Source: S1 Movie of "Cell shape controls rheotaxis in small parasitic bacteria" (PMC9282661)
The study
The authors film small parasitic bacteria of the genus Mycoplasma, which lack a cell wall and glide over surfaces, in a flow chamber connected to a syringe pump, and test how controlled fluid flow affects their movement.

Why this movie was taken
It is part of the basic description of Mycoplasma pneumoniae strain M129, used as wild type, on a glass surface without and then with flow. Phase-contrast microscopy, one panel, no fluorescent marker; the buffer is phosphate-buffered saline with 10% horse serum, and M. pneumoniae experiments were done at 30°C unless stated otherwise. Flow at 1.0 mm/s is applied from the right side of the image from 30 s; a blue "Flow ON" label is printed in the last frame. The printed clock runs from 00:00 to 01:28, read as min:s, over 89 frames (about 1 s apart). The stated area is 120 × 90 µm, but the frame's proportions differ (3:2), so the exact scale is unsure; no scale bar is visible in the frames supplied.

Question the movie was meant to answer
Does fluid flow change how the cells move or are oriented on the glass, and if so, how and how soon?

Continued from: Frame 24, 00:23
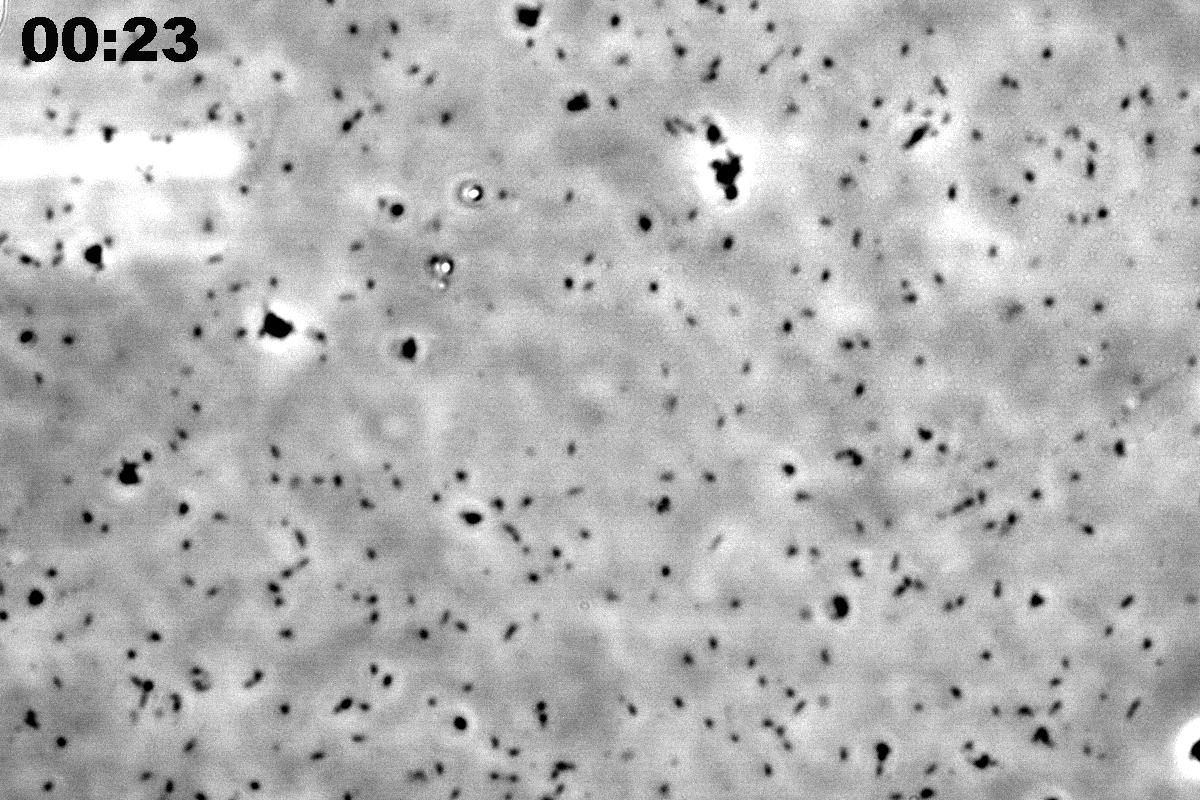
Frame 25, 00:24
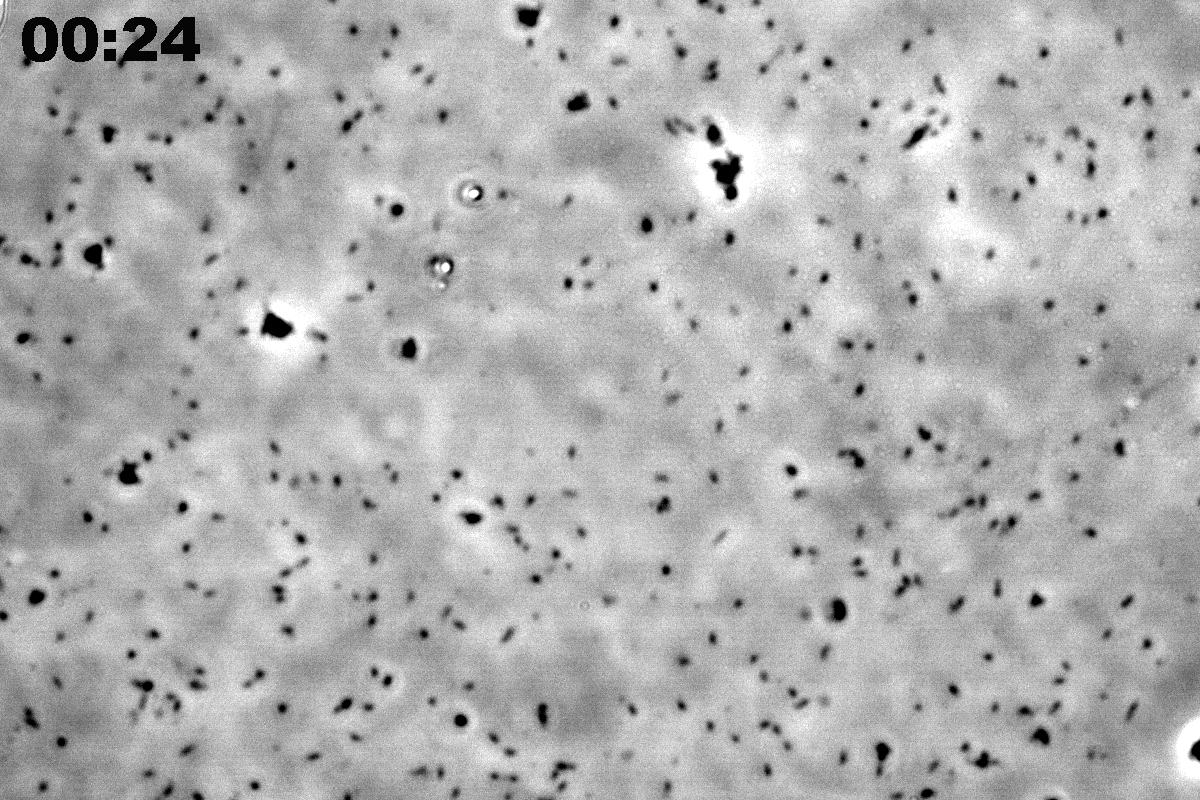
*M. pneumoniae* cells keep drawing apart and together under their own traction, with no imposed flow. Beside the large fixed clump in the left half, a slender, faint cell steps right along its long axis, about 0.6 µm if the stated width holds. Several cells to the clump's left step left by roughly 0.4 µm, while one above them moves right and slightly up. Lower left, two neighbours part, and in the short row described earlier the same cell takes a second step left, so its attachment organelle probably kept its aim. Near the bottom, a close pair now reads as one body, perhaps through contact.

A small cell just above the large clump is no longer visible. It may have let go or left the focal plane; this single loss cannot be blamed on flow.

With the bright body overhead gone, the cells beneath it reappear almost exactly where they were, confirming that they had stayed attached.

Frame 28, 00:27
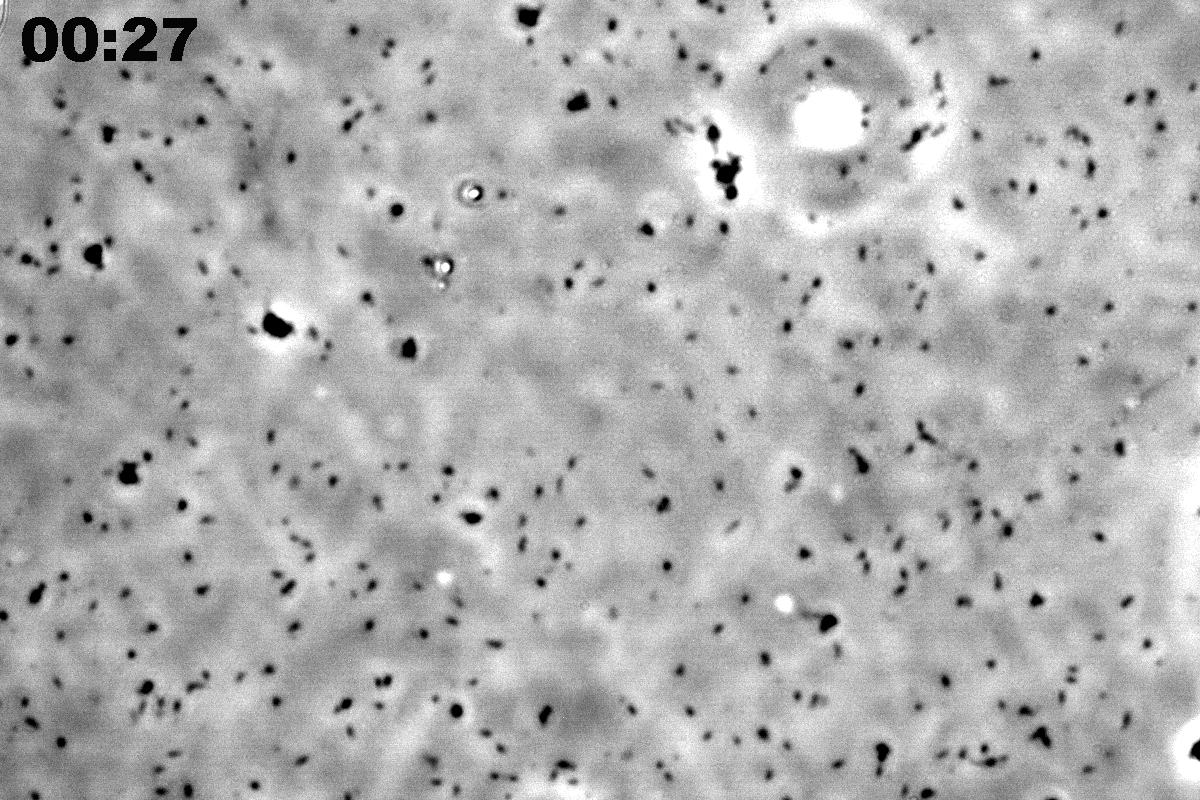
*M. pneumoniae* cells still pull themselves independently, and some now turn sharply before any flow is imposed. At lower right, a short rod swings through roughly a right angle or more over 3 s while shifting only about 0.7 µm, if the stated width holds. It probably pivots about the gripping pole, though two touching cells rearranging could look similar. Just left of it, the small haloed clump keeps gliding down and left at about 0.5 µm/s while a small cell beneath it turns and moves right. Nearby, a close pair merges into one outline and a small cell moves up against a darker neighbour. These contacts show no shared downstream pull, and large turns clearly need no flow.

The new bright disc and spots are probably suspended material above the focal plane. The disc shifts only a few micrometres between 00:26 and 00:27 and looks sharp and round by then, so the slow drift of the overlying buffer has nearly stopped. Attached cells move as before, which again shows that this drift was not what moved them.

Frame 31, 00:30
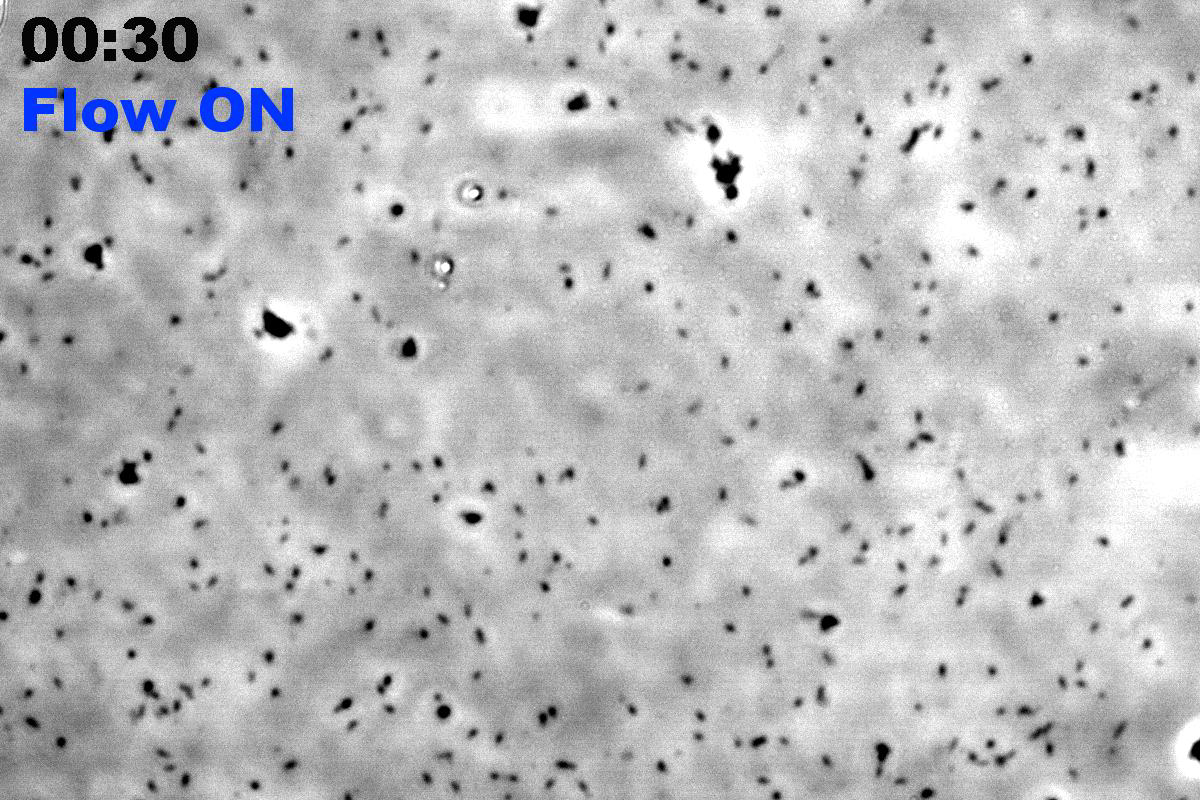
The overlying buffer is moving again, but *M. pneumoniae* cells still hold the glass and steer themselves. A suspended disc drifts leftward, downstream, by about 3 µm in the second to 00:28, then about 11 and 16 µm in the next two, as the Flow ON label appears at 00:30. That is far below 1.0 mm/s and no faster than the drift seen earlier, so the imposed flow has barely begun to reach these cells.

The attached cells show no shared response yet: about as many step with the stream as against it. In the right half, a Y-shaped group separates into three cells, while just below it two neighbours meet end to end as one slanted rod. A short horizontal body farther down swings to nearly vertical, stretching into two lobes, probably cells parting in contact. Its turn is gradual and starts early, so it resembles the earlier spontaneous pivots. The small haloed clump, which had glided steadily, has come to rest since 00:27. Long axes remain mixed; any realignment must come with stronger or longer flow.

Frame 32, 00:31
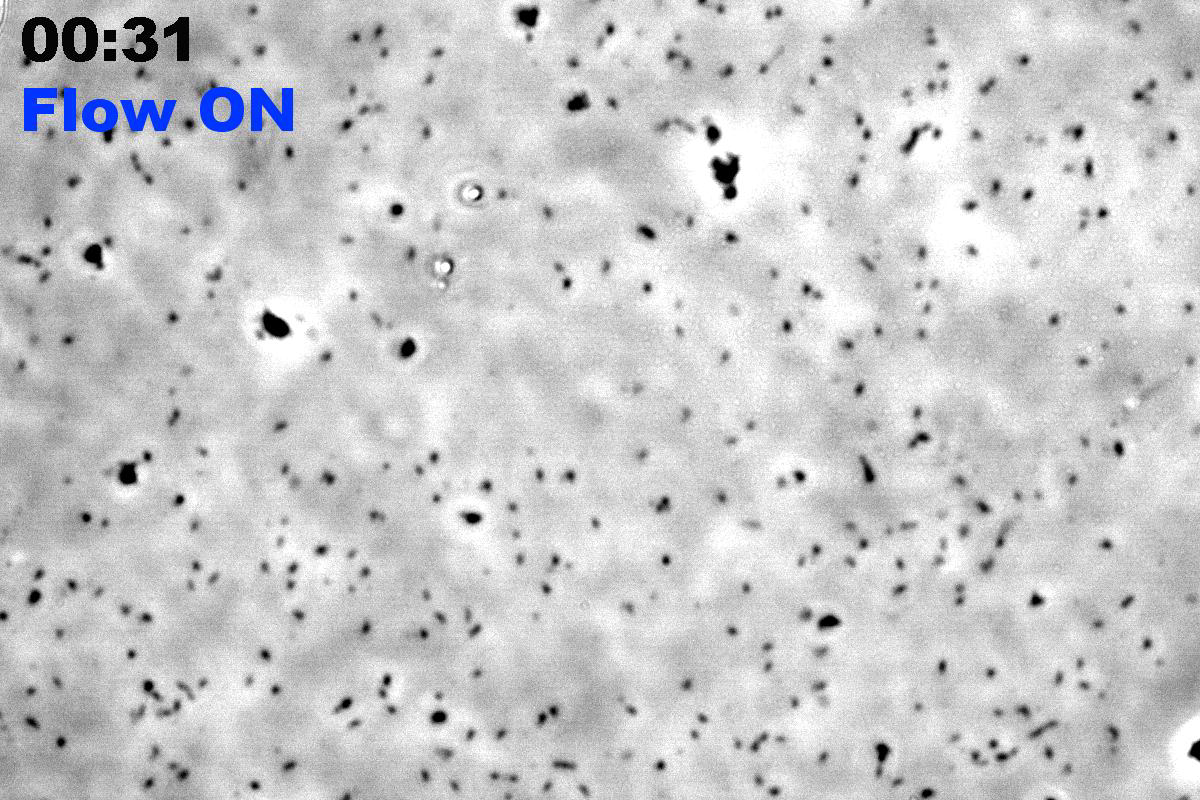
Drag now reaches the *M. pneumoniae* cells, although adhesin grip still holds nearly all of them. In the second after the label, downstream steps outnumber upstream ones about two to one among the cells that shift, and even the large clumps lean 0.1-0.2 µm downstream, if the stated width holds. Bright-ringed bodies stuck to the glass do not shift, so the stage has not moved: the cells are being pushed while anchored. In the right half, a slanted short body swings through roughly a right angle and ends about 0.9 µm downstream. A rod below the small haloed clump shifts left and up as it turns nearly horizontal. Such rapid displacement with turning fits drag swinging a free rear around a gripping pole, but spontaneous pivots have looked similar.

Some cells still move right, against the flow, and long axes remain mixed, so one second has not aligned the population. The two-lobed body that swung earlier now looks like two cells, supporting the contact reading. The large suspended bright bodies have gone, probably swept away as flow strengthens.

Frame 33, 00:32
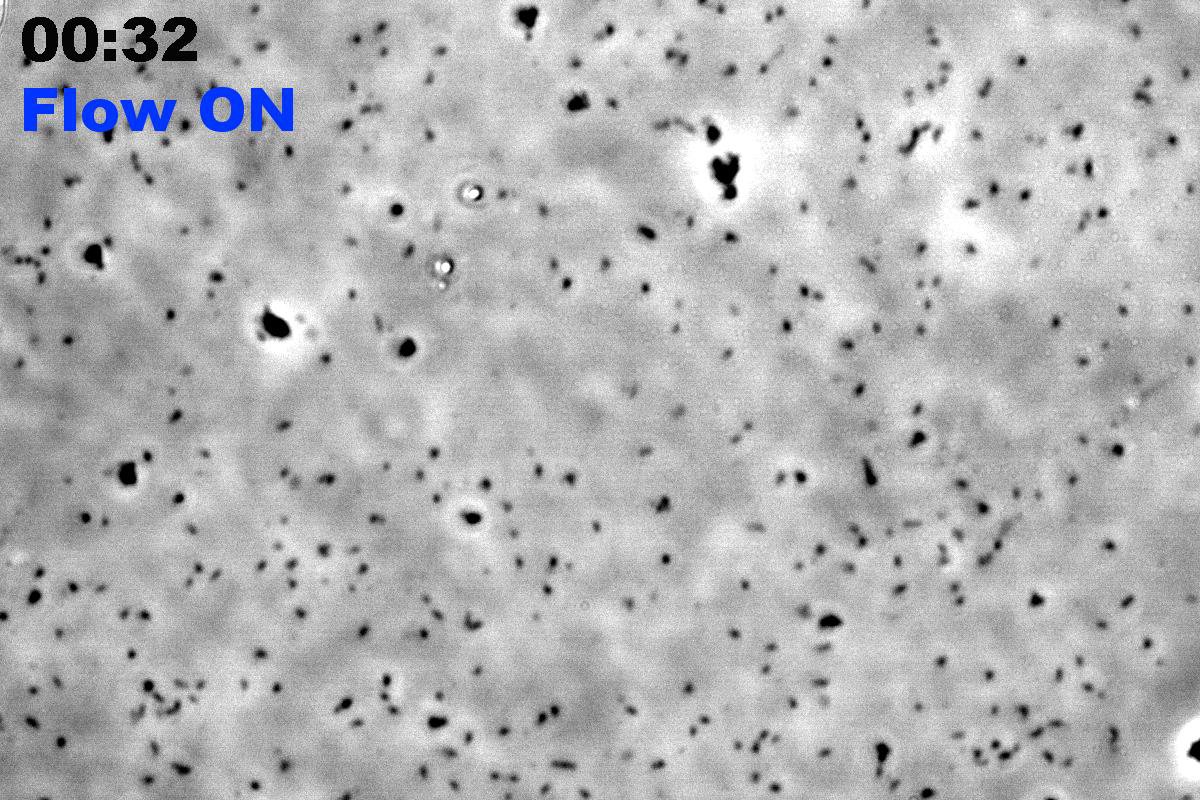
The downstream push has passed, and flow has not yet imposed a common heading: adhesin grip keeps nearly all *M. pneumoniae* cells on the glass, and each moves at about its own gliding pace. Across the field, downstream and upstream steps are now equal in number. The jerk of the previous second was therefore a single small displacement, as expected if drag takes up slack in anchored bodies; cells carried by the current would have kept going.

Several cells make their own way. A club-shaped dark rod slides by about 0.4-0.5 µm along its long axis, mainly across the flow, if the stated width holds, and two small faint cells to its left step right, upstream, by a similar amount. Their attachment organelles can evidently out-pull the present near-wall drag.

The two-lobed body above the rod becomes compact, either as touching cells rearrange or as one tips relative to the glass. One small cell left of the rod is no longer visible and may have detached, but one loss also occurred before flow. Long axes remain mixed.

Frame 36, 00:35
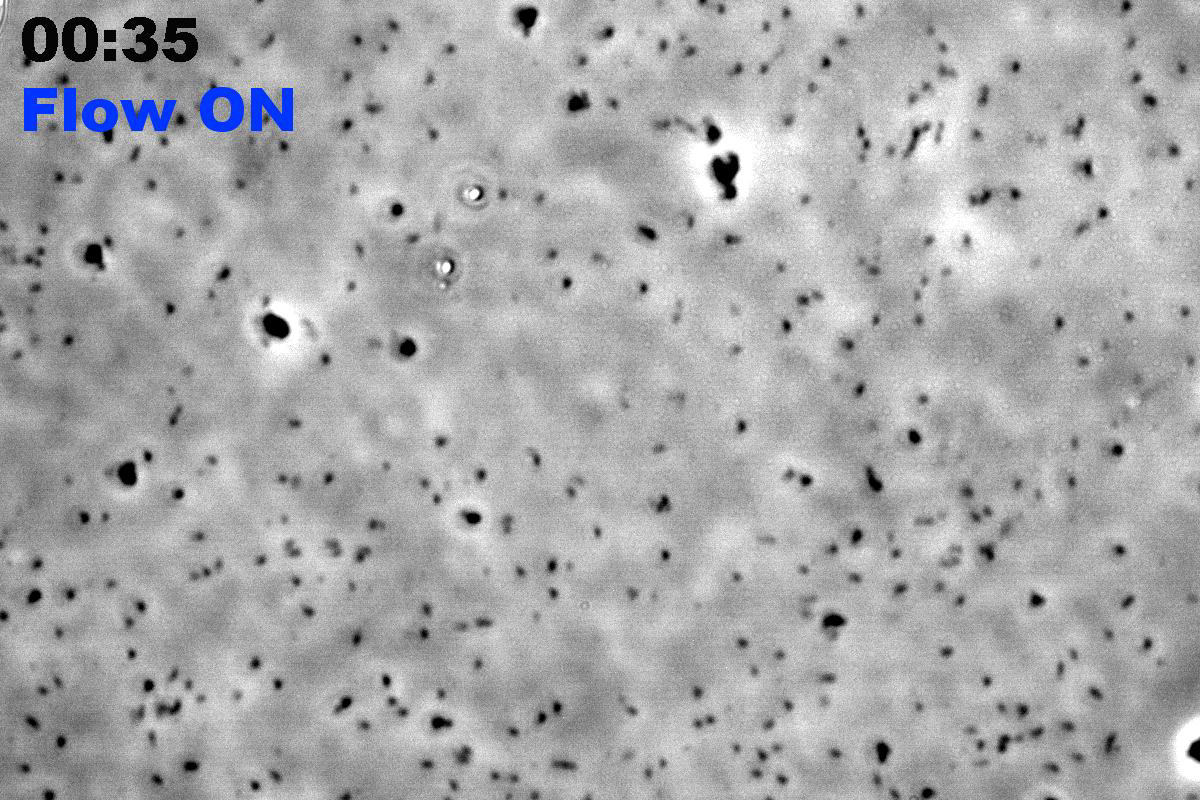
*M. pneumoniae* cells are already starting to favour the upstream direction, only three to five seconds after the flow label. Among cells that shift appreciably between 00:32 and 00:35, about twice as many go against the stream as with it, whereas before flow the two were about equal. In the lower right, several small cells advance upstream at about 0.3-0.4 µm/s if the stated width holds. Drag could only carry loose cells the other way, so adhesin-driven gliding must supply this advance.

One short rod in the lower right shows how the heading may change. It was gliding crosswise with its long axis across the flow at 00:30, and by 00:35 its axis has tilted well toward the flow line while it keeps moving forward. Drag on the trailing body probably turns the gripping pole bit by bit.

The bias is still weak. One member of a close pair moves downstream at about 0.5 µm/s while its partner stays put. Three neighbouring pairs, one just below the club-shaped rod, close into compact bodies, and another to its right resolves into two cells. Long axes look mixed, though the image softens briefly here, so they are hard to judge.

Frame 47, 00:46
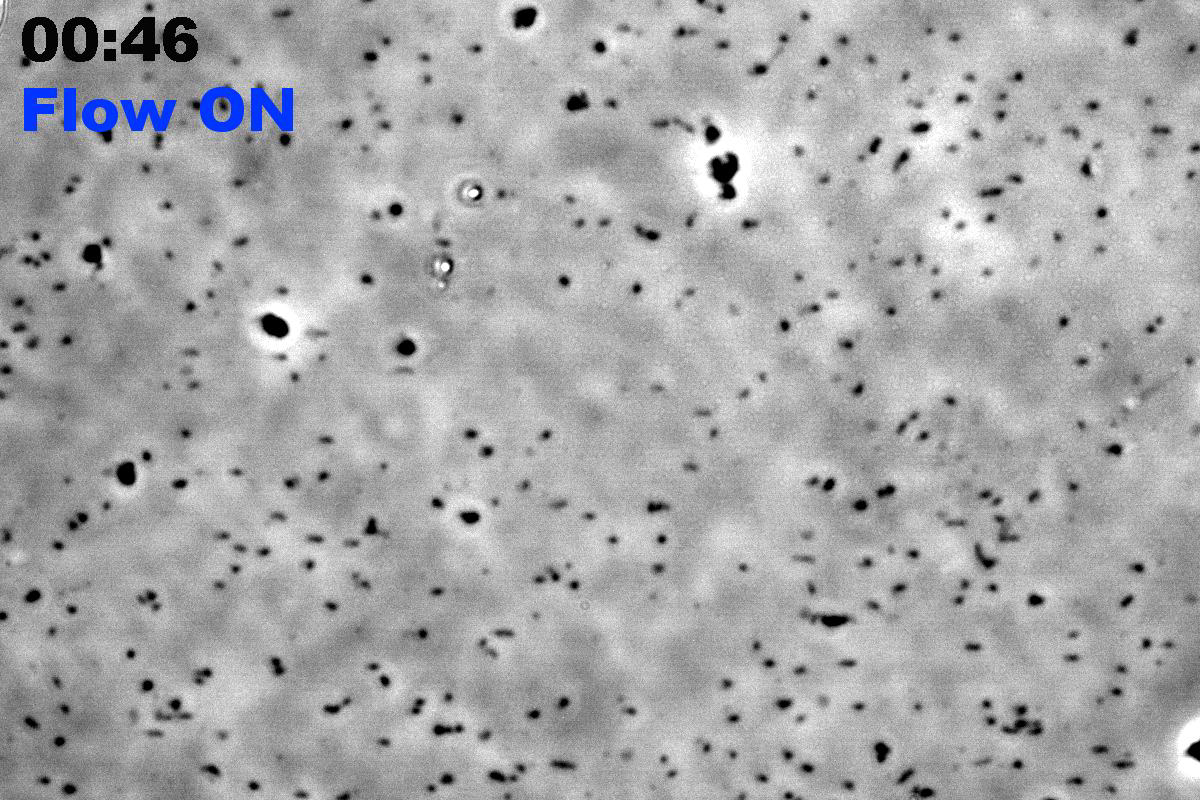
*Mycoplasma pneumoniae* cells now glide upstream as a population, and their bodies have turned into line with the flow. Between 00:36 and 00:38 attached cells and clumps lean a little farther downstream, so drag is probably still rising. By about 00:39 nearly 60% of elongated outlines lie within 30° of the flow line, against about 30% before flow, and this then holds. Over 00:35-00:46, 58 tracked cells gain more than 1 µm upstream and only four lose as much, mostly at 0.2-0.3 µm/s if the stated width holds. Adhesin-driven traction must power this, since drag pushes the other way.

Individual cells turn around: every one of 17 followed cells with a downstream component to its heading just before flow has an upstream component by 00:40-00:45. Selective loss of badly aimed cells therefore cannot explain the change, and there is no mass detachment. Probably drag swings each rear downstream around the gripping front pole, as on a weathervane, leaving the organelle aimed upstream.

The response is incomplete: about half the tracked cells barely move, and some rods remain slanted. The club-shaped rod bends, touches a neighbour and separates into two bodies, so it was probably several cells in contact.

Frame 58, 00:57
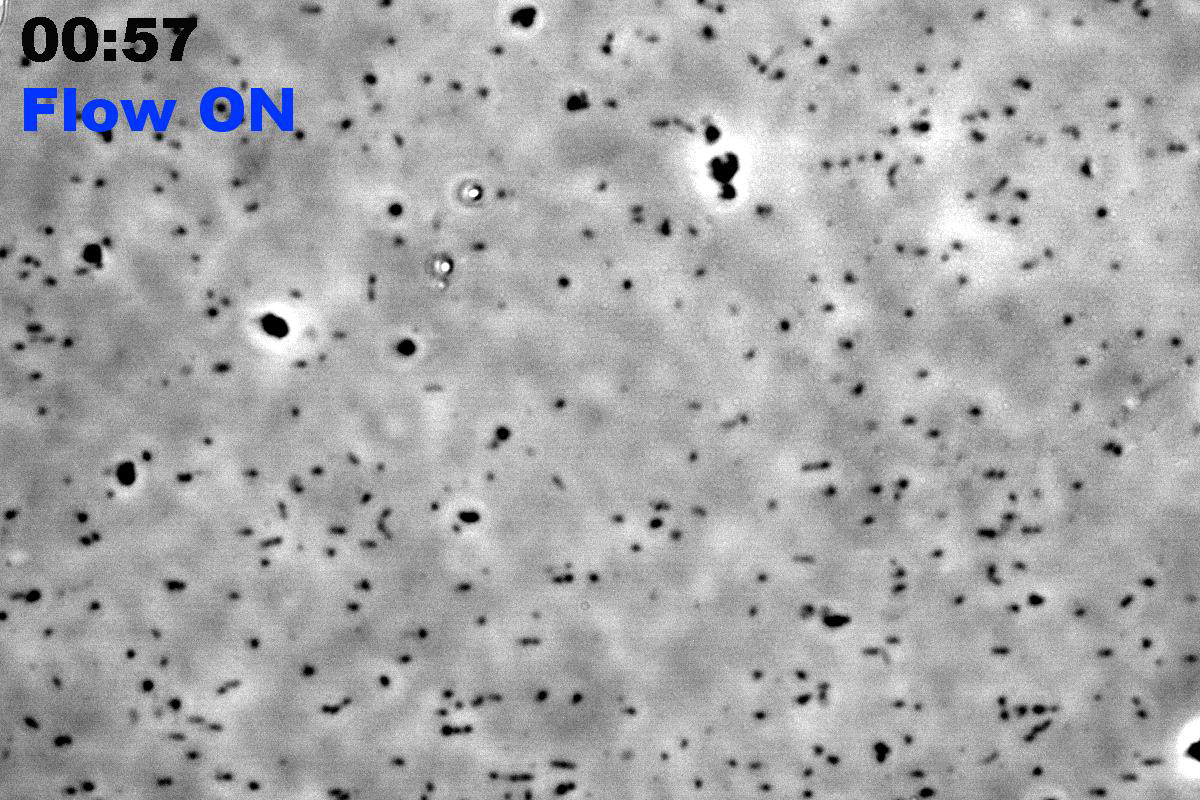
Directed upstream gliding is now sustained: *M. pneumoniae* cells keep pulling against the flow well after its onset. Left of centre, a compact dark cell advances steadily upstream by about 3 µm in 11 s, and a slender flow-aligned cell and a faint rod beneath a fixed dark clump cover similar distances, roughly 0.25-0.3 µm/s if the stated width holds. Neighbouring cells and clumps stay put, so adhesin cycling, not drift, must drive this. The pace is somewhat below the fastest movers before flow, perhaps because of drag load, though different cells are being compared.

Two neighbours advance upstream together, close their gap and become one compact body, so contact need not stop progress. Nearby, a triangular body resolves into a small cell that moves mostly across the flow and a curved body that edges upstream while lying crosswise. Alignment is therefore incomplete: drag probably biases steering of the gripping pole without fixing it. Cells remain plentiful, with no sign of mass detachment.

